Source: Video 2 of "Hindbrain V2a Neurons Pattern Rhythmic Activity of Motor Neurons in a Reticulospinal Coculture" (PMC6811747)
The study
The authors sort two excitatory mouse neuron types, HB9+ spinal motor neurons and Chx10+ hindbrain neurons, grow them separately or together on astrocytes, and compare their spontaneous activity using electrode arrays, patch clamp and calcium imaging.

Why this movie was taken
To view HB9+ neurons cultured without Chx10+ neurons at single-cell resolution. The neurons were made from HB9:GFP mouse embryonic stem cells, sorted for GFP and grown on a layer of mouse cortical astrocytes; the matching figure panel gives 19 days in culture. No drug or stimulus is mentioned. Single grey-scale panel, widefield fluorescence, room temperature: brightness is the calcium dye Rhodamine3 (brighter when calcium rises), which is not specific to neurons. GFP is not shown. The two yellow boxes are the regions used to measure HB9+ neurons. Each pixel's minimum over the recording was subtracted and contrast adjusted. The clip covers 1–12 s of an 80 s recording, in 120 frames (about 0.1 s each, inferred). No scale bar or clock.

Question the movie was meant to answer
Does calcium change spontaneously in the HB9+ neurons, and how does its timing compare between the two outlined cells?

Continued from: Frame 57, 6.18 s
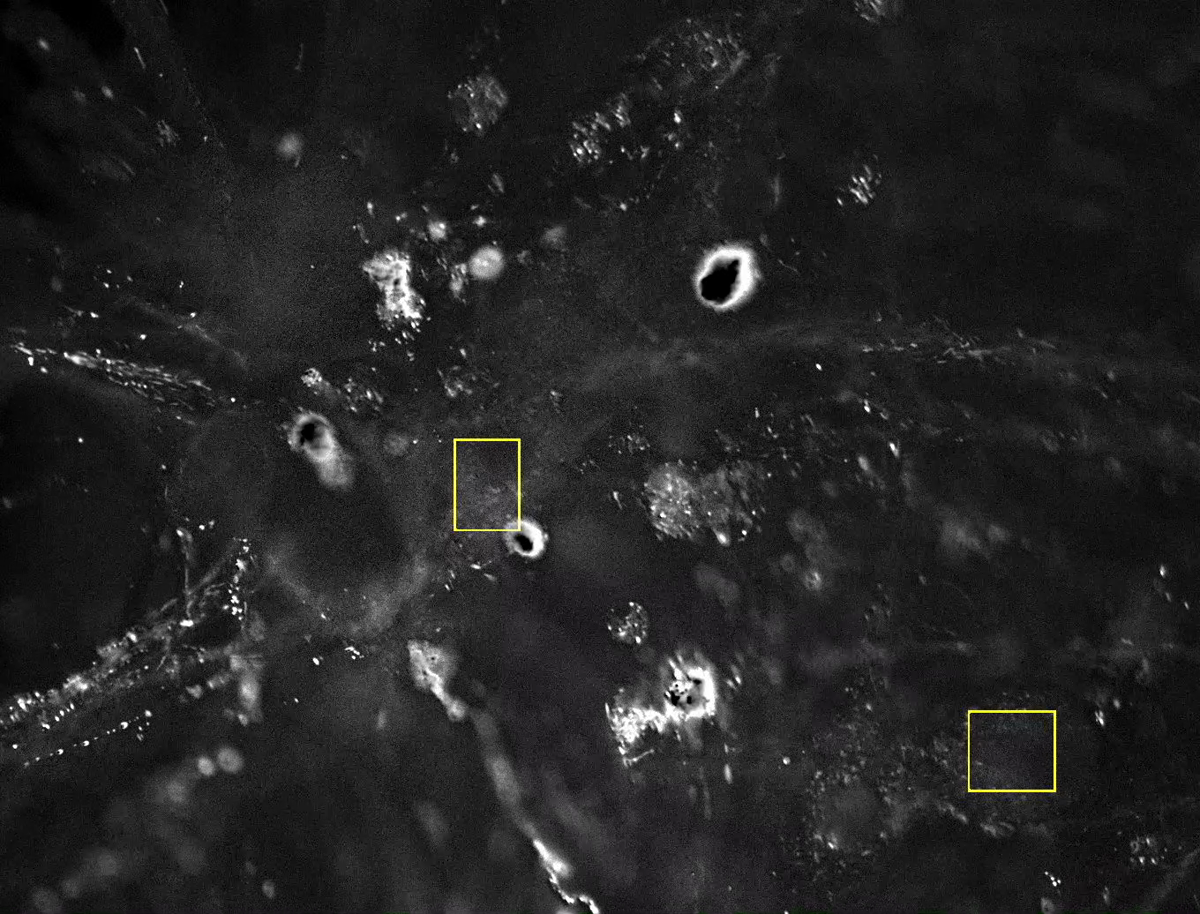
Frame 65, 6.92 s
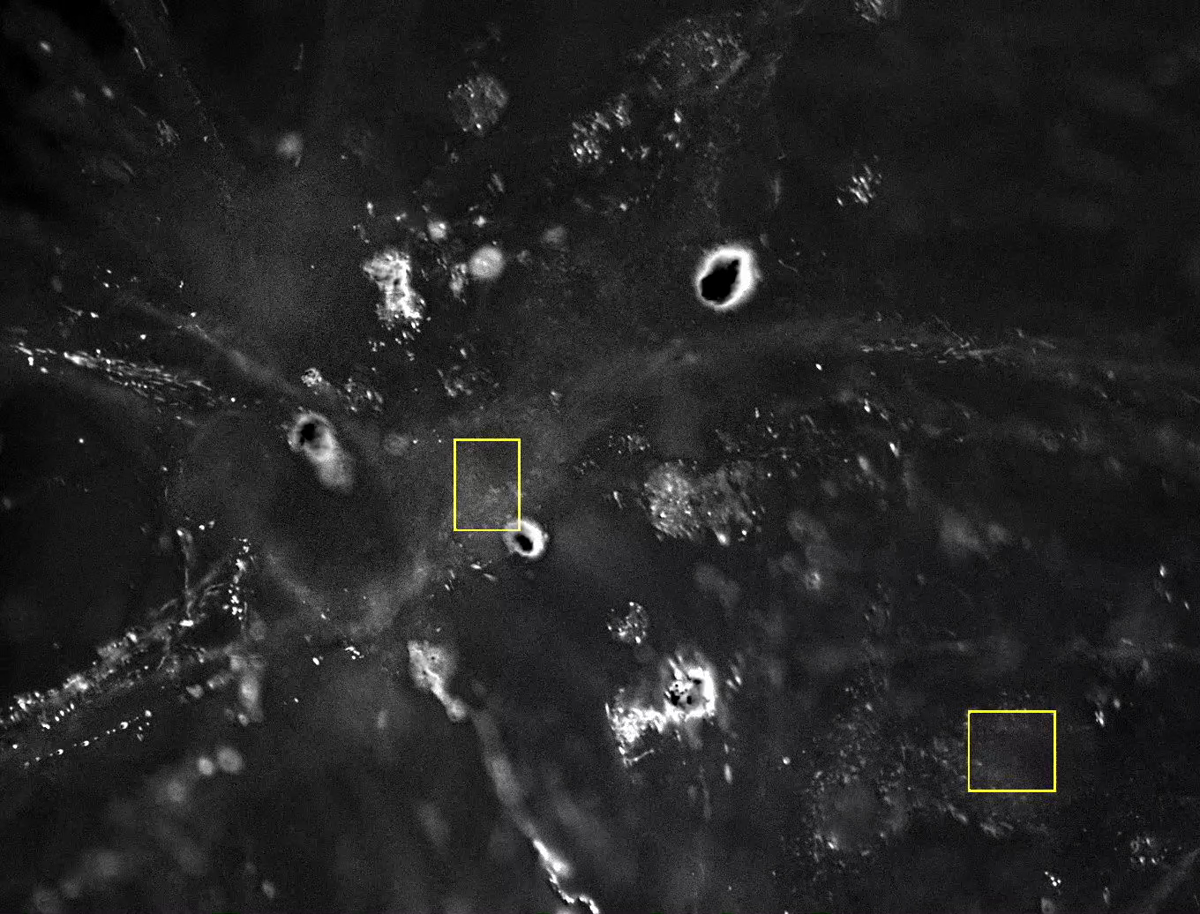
The left HB9+ neuron fires another burst, apparently a weaker one. Its soma and upper-right process brighten together between 6.18 and 6.27 s, then both dim over the next half second while the soma keeps a modest signal. A smaller rise with the same fast onset would fit fewer spikes opening voltage-gated calcium channels.

The widely branched fine processes had lit up one frame earlier, at 6.18 s, as they did about 0.2 to 0.3 s before the bursts at 2.20 and 4.33 s. Their pattern covers the field well beyond this neuron, so the earlier rise is better read as activity in neighbouring neurites than as the left cell's thin parts leading its soma. They might supply excitatory input, but the left neuron has also burst without them, at 3.13 and 4.79 s.

By 6.92 s the left soma and its processes begin to rise together, slightly, as they did just before the large jump at 4.33 s, so a new burst may be starting. A short stretch of a process toward the upper left also brightens, and may be a separate event.

The right outlined neuron still shows no step.

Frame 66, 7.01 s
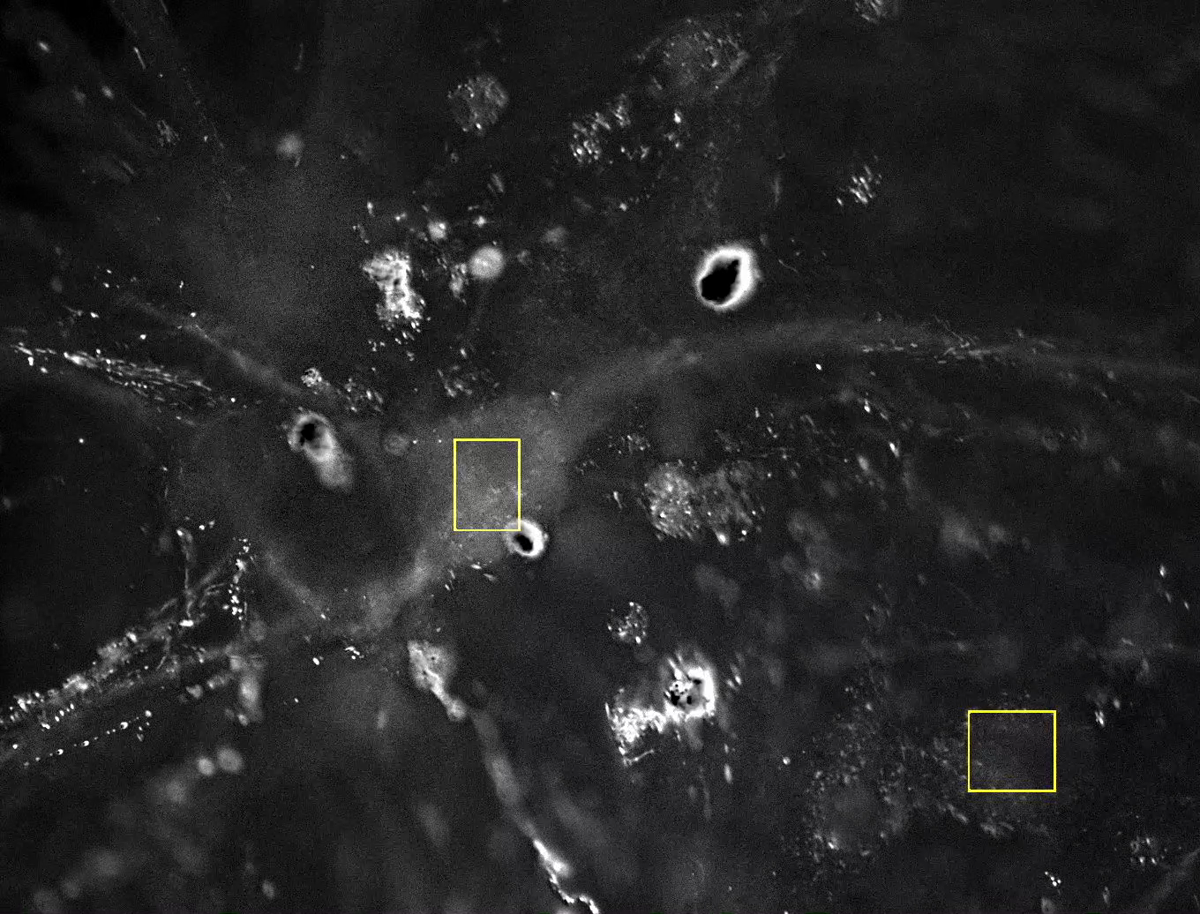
The left HB9+ neuron fires another burst, so the slight brightening at 6.92 s was its onset. By the next frame calcium rises through the soma out to its margins, along the whole visible upper-right process and in the lower-left band, again the fast, cell-wide entry expected when spikes open voltage-gated channels.

Soma and process had each made a similar small part of their rise at 6.92 s, so neither clearly leads at this frame rate. A delay between dendrite and soma of less than about 0.1 s could not be seen. The widely branched fine processes do not light up before this burst, so their activity is not needed for the neuron to fire. The process toward the upper left changes little in this step, so it may belong to another cell.

This rise comes about 0.75 s after the last, so the intervals remain irregular. The right outlined neuron still shows no detectable transient, and again nothing matches its neighbour's burst.

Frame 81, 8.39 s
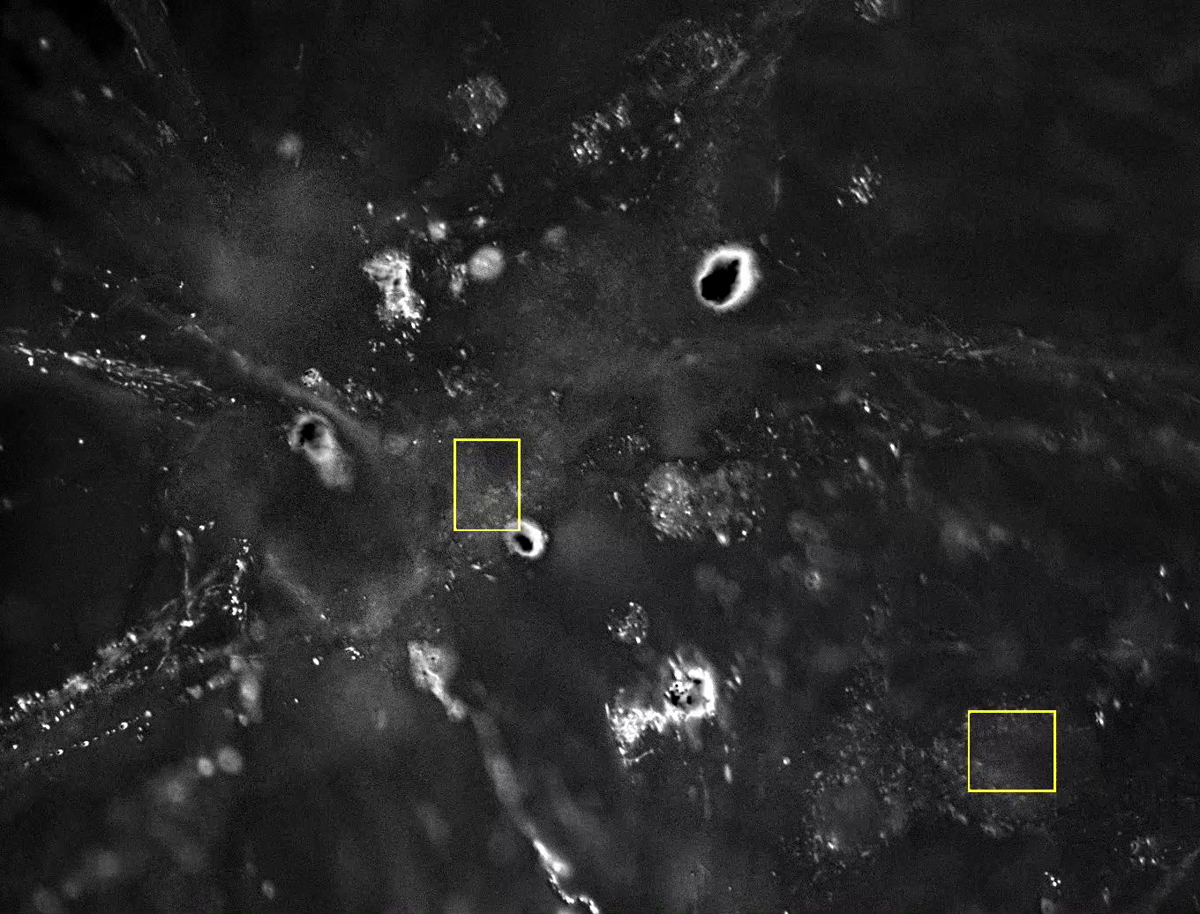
The left HB9+ neuron clears the load from its 7.01 s burst and shows no further large burst through 8.39 s. The outer soma loses most of its rise within about 0.4 s, while the rounded core takes about twice as long and levels off by 8.39 s. Repeated recovery suggests that its pumps and exchangers remain effective between bursts.

At 8.03 s the widely branched fine processes light up again, about as fast as before. The left soma does not follow this time, so if they provide input, it is not always enough to make this neuron fire. The broad cell above rises on its own at 8.39 s.

A process reaching in from the upper left behaves differently. A bright front moves along it, passing beside the ring-like body from about 7.7 s and still advancing at 8.39 s. Spikes light the fine neurites across the whole field within a frame or two, so this far slower travel suggests store release creeping from site to site, probably in an astrocyte, though the dye cannot confirm the cell type.

The right outlined neuron shows no clear transient, so even more than a second after its neighbour's burst there is no detectable delayed response.

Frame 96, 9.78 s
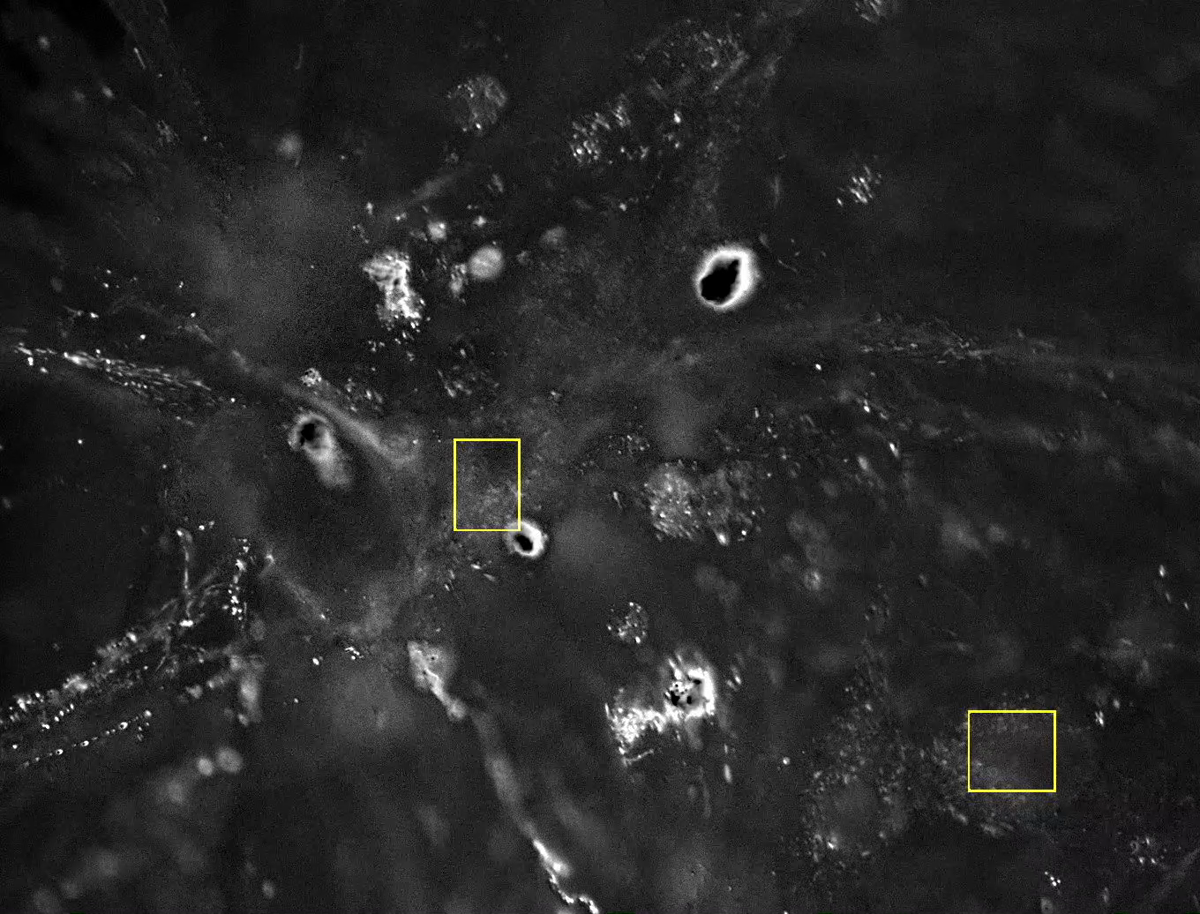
The left HB9+ neuron stays between bursts: its boxed soma keeps only a faint, speckled signal and shows no new fast rise, now nearly 2.8 s after the 7.01 s burst. This is its longest pause so far, since the earlier clear bursts were 0.5 to 1.5 s apart. It fits irregular firing rather than failing excitability, as calcium recovered fully beforehand.

The culture around it is not silent. At about 8.95 to 9.04 s a further set of thin, beaded neurites crossing the field beyond the soma lights up within a frame or two, in a pattern unlike the earlier ones, so yet another unoutlined neuron has probably fired.

The slow calcium front in the process from the upper left continues past the ring-like body and by 9.78 s reaches the edge of the left soma. A steady advance lasting more than a second suits store release spreading from site to site, probably in an astrocyte, better than a spike, which would cover this length within one frame. The left soma does not respond, so this signal is not visibly driving it.

The right outlined neuron continues its slow, steady brightening without any step.

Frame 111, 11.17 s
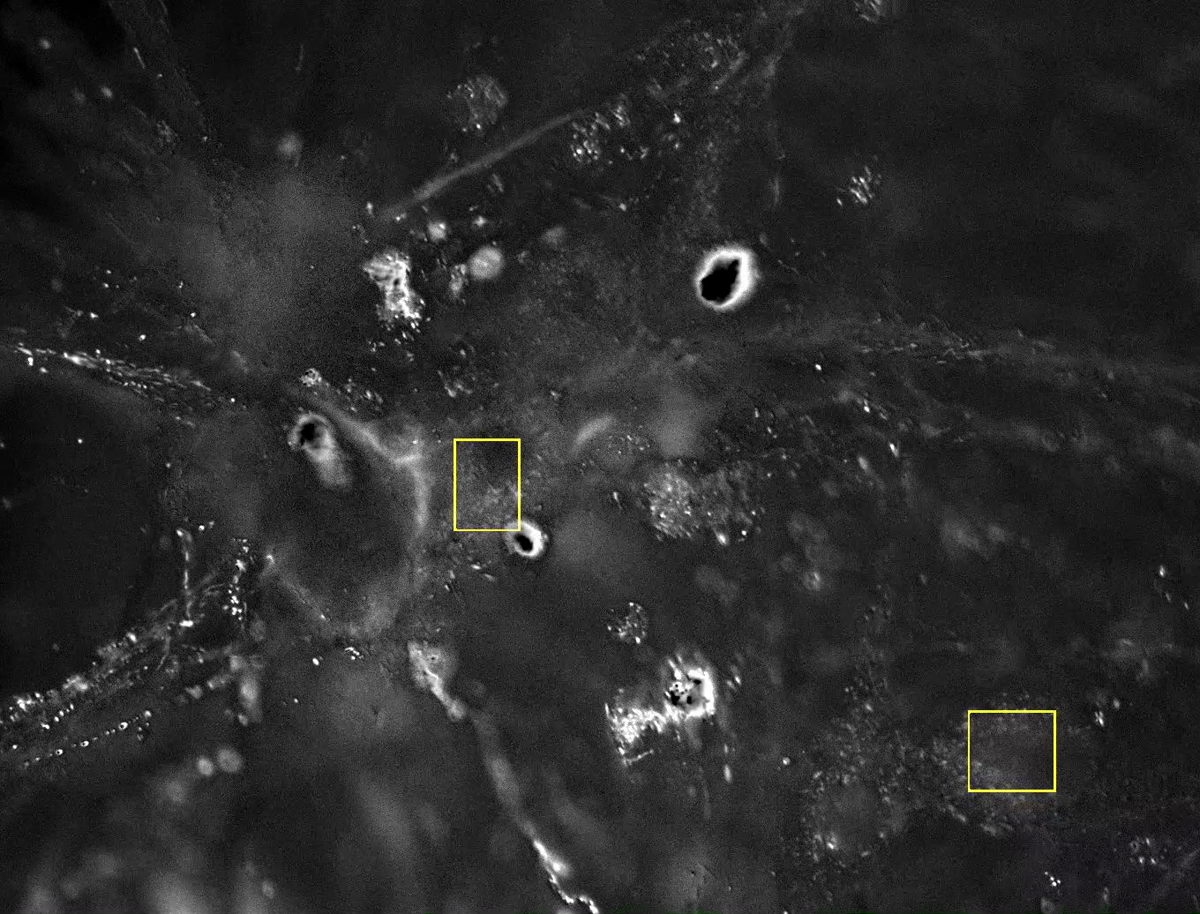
A slow calcium wave is still travelling through the process beside the left HB9+ neuron. From 9.78 to 11.0 s its front turns at the old tip and runs down the curved edge next to the soma, toward the lower-left band, while the stretch further back toward the upper left fades. It has taken nearly 4 s to cover roughly one soma length. A steady front whose rear recovers fits regenerative store release, probably in an astrocyte, and makes movement of the process itself unlikely.

At 10.98 s the widely branched fine processes light up again across the field, with strands along the same curved edge. They take about two frames against the wave's seconds, so two mechanisms share this space: probable spikes in neurites and probable slow release in glia. The left soma fires no burst with either.

A second, separate process above lights up progressively along its length toward the upper right. A short segment beyond the boxed soma appears from about 10.3 s and grows, and blurred areas in the lower part of the field begin to rise from about 10.5 s. Several slow events therefore overlap, though nothing shows they are linked.

The right outlined neuron again shows no clear transient.

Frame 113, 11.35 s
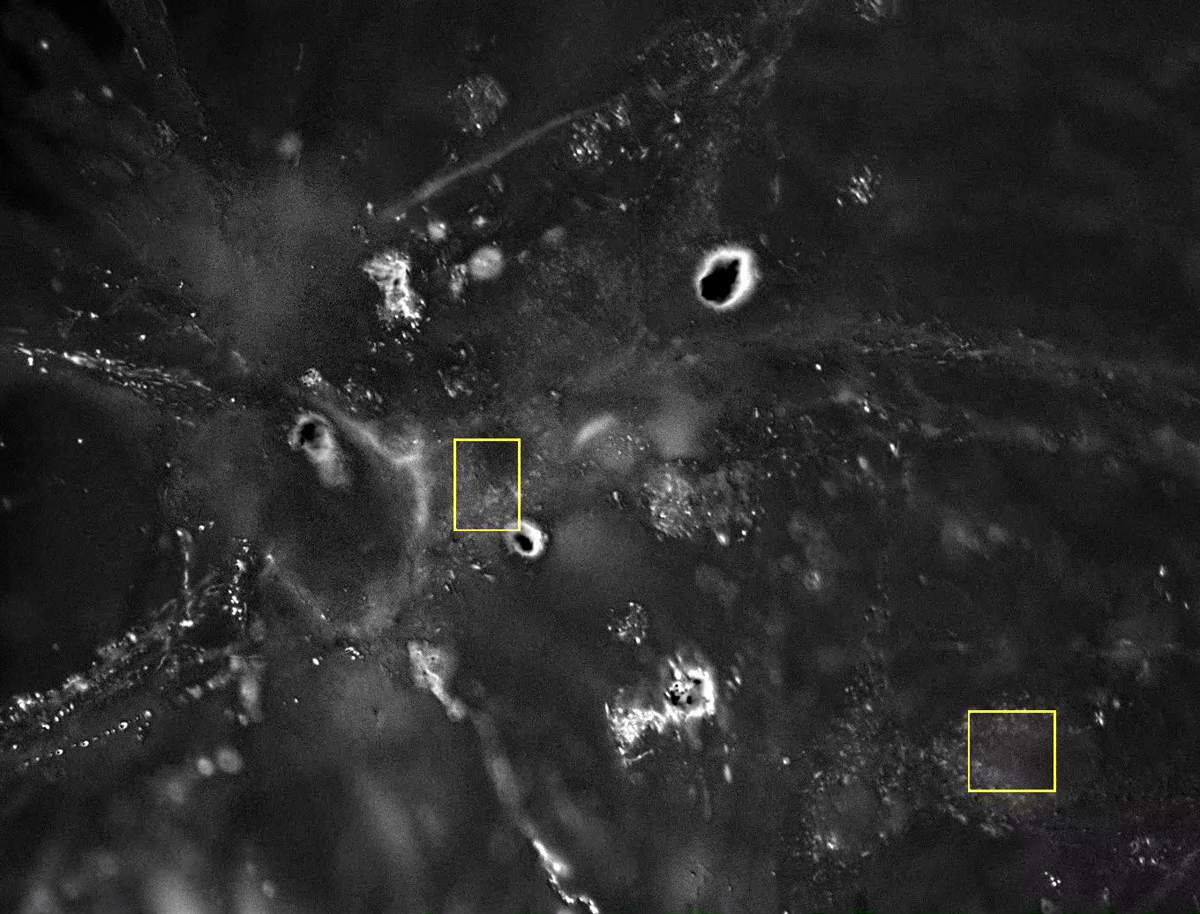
The left HB9+ neuron stays between bursts. Its boxed soma keeps the same faint, speckled signal with no fast rise, and its upper-right process does not light up as it did at each earlier burst. At more than 4 s since the 7.01 s burst, this pause is far longer than the 0.5 to 1.5 s between its earlier clear bursts. It still fits irregular firing, since calcium cleared normally beforehand, though lone spikes too small to detect could continue. The fine neurites that lit up at 10.98 s are dimming without having recruited it.

The slow wave beside it barely moves in 0.2 s: the curved edge next to the soma stays raised, with no clear further advance. Spike-driven calcium filled the left neuron within about a frame or two, so this pace again favours store release, probably in an astrocyte. The short segment beyond the soma brightens, continuing its gradual rise, but its cell of origin is unclear.

The right outlined neuron again shows no clear transient.

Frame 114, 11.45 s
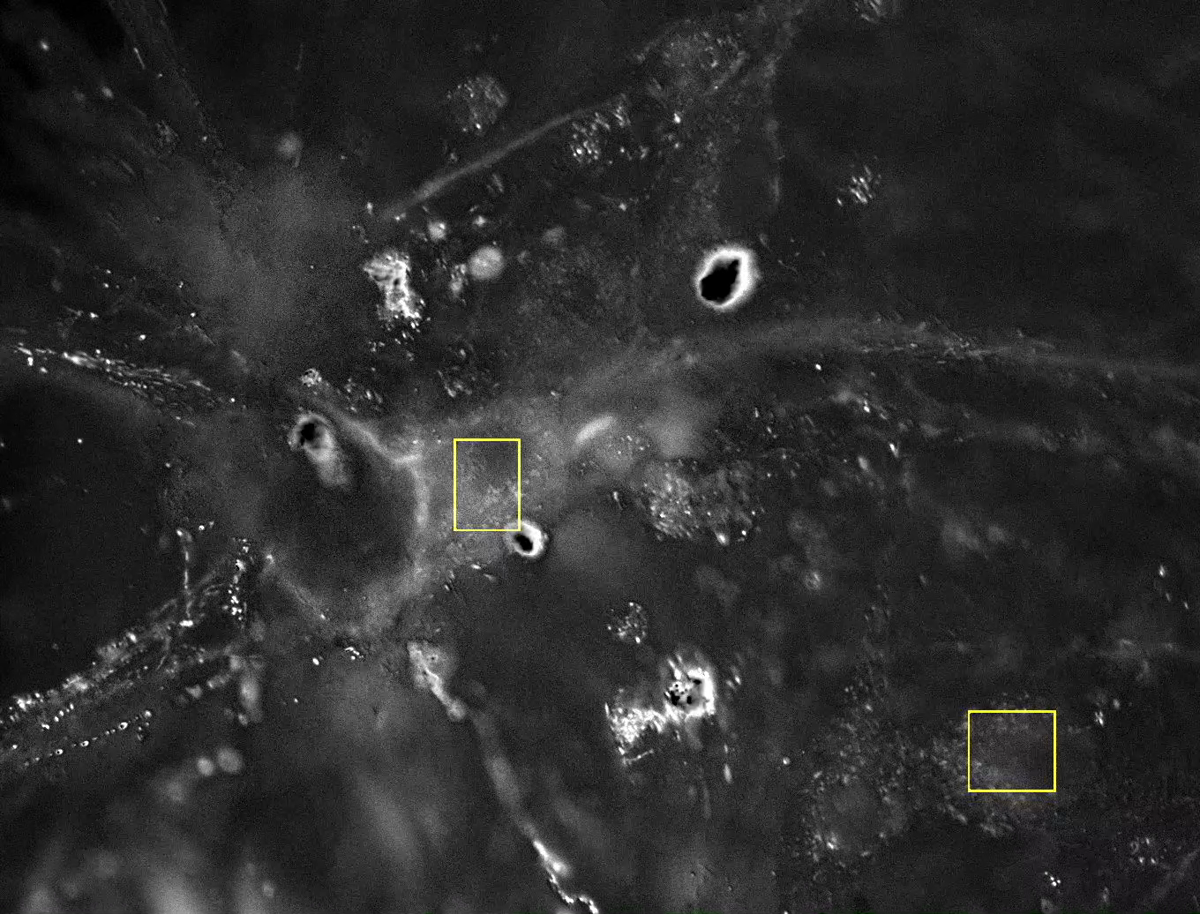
The left HB9+ neuron fires again after about 4.4 s of quiet, so the long pause was a gap in irregular firing, not lost excitability. Between 11.35 and 11.45 s, calcium rises together around the soma, along the upper-right process as far as the edge of the field, and in the lower-left band. That one-frame, cell-wide entry again points to spikes opening voltage-gated channels. Because the band rises with the soma, at least part of it probably belongs to this neuron, even though other neurites and the slow wave's cell overlap it.

The upper part of the box rises as well, though it remains darker than the rest of the soma because it starts lower. Calcium has therefore already begun to reach the soma's core in this frame, whether or not a nucleus lies there.

The slow wave's curved edge hardly changes, and the widely branched neurites had fired about 0.5 s earlier. Either could have preceded this burst by coincidence; one pairing cannot show that it excited the neuron. The right outlined neuron shows no matching rise in this frame.

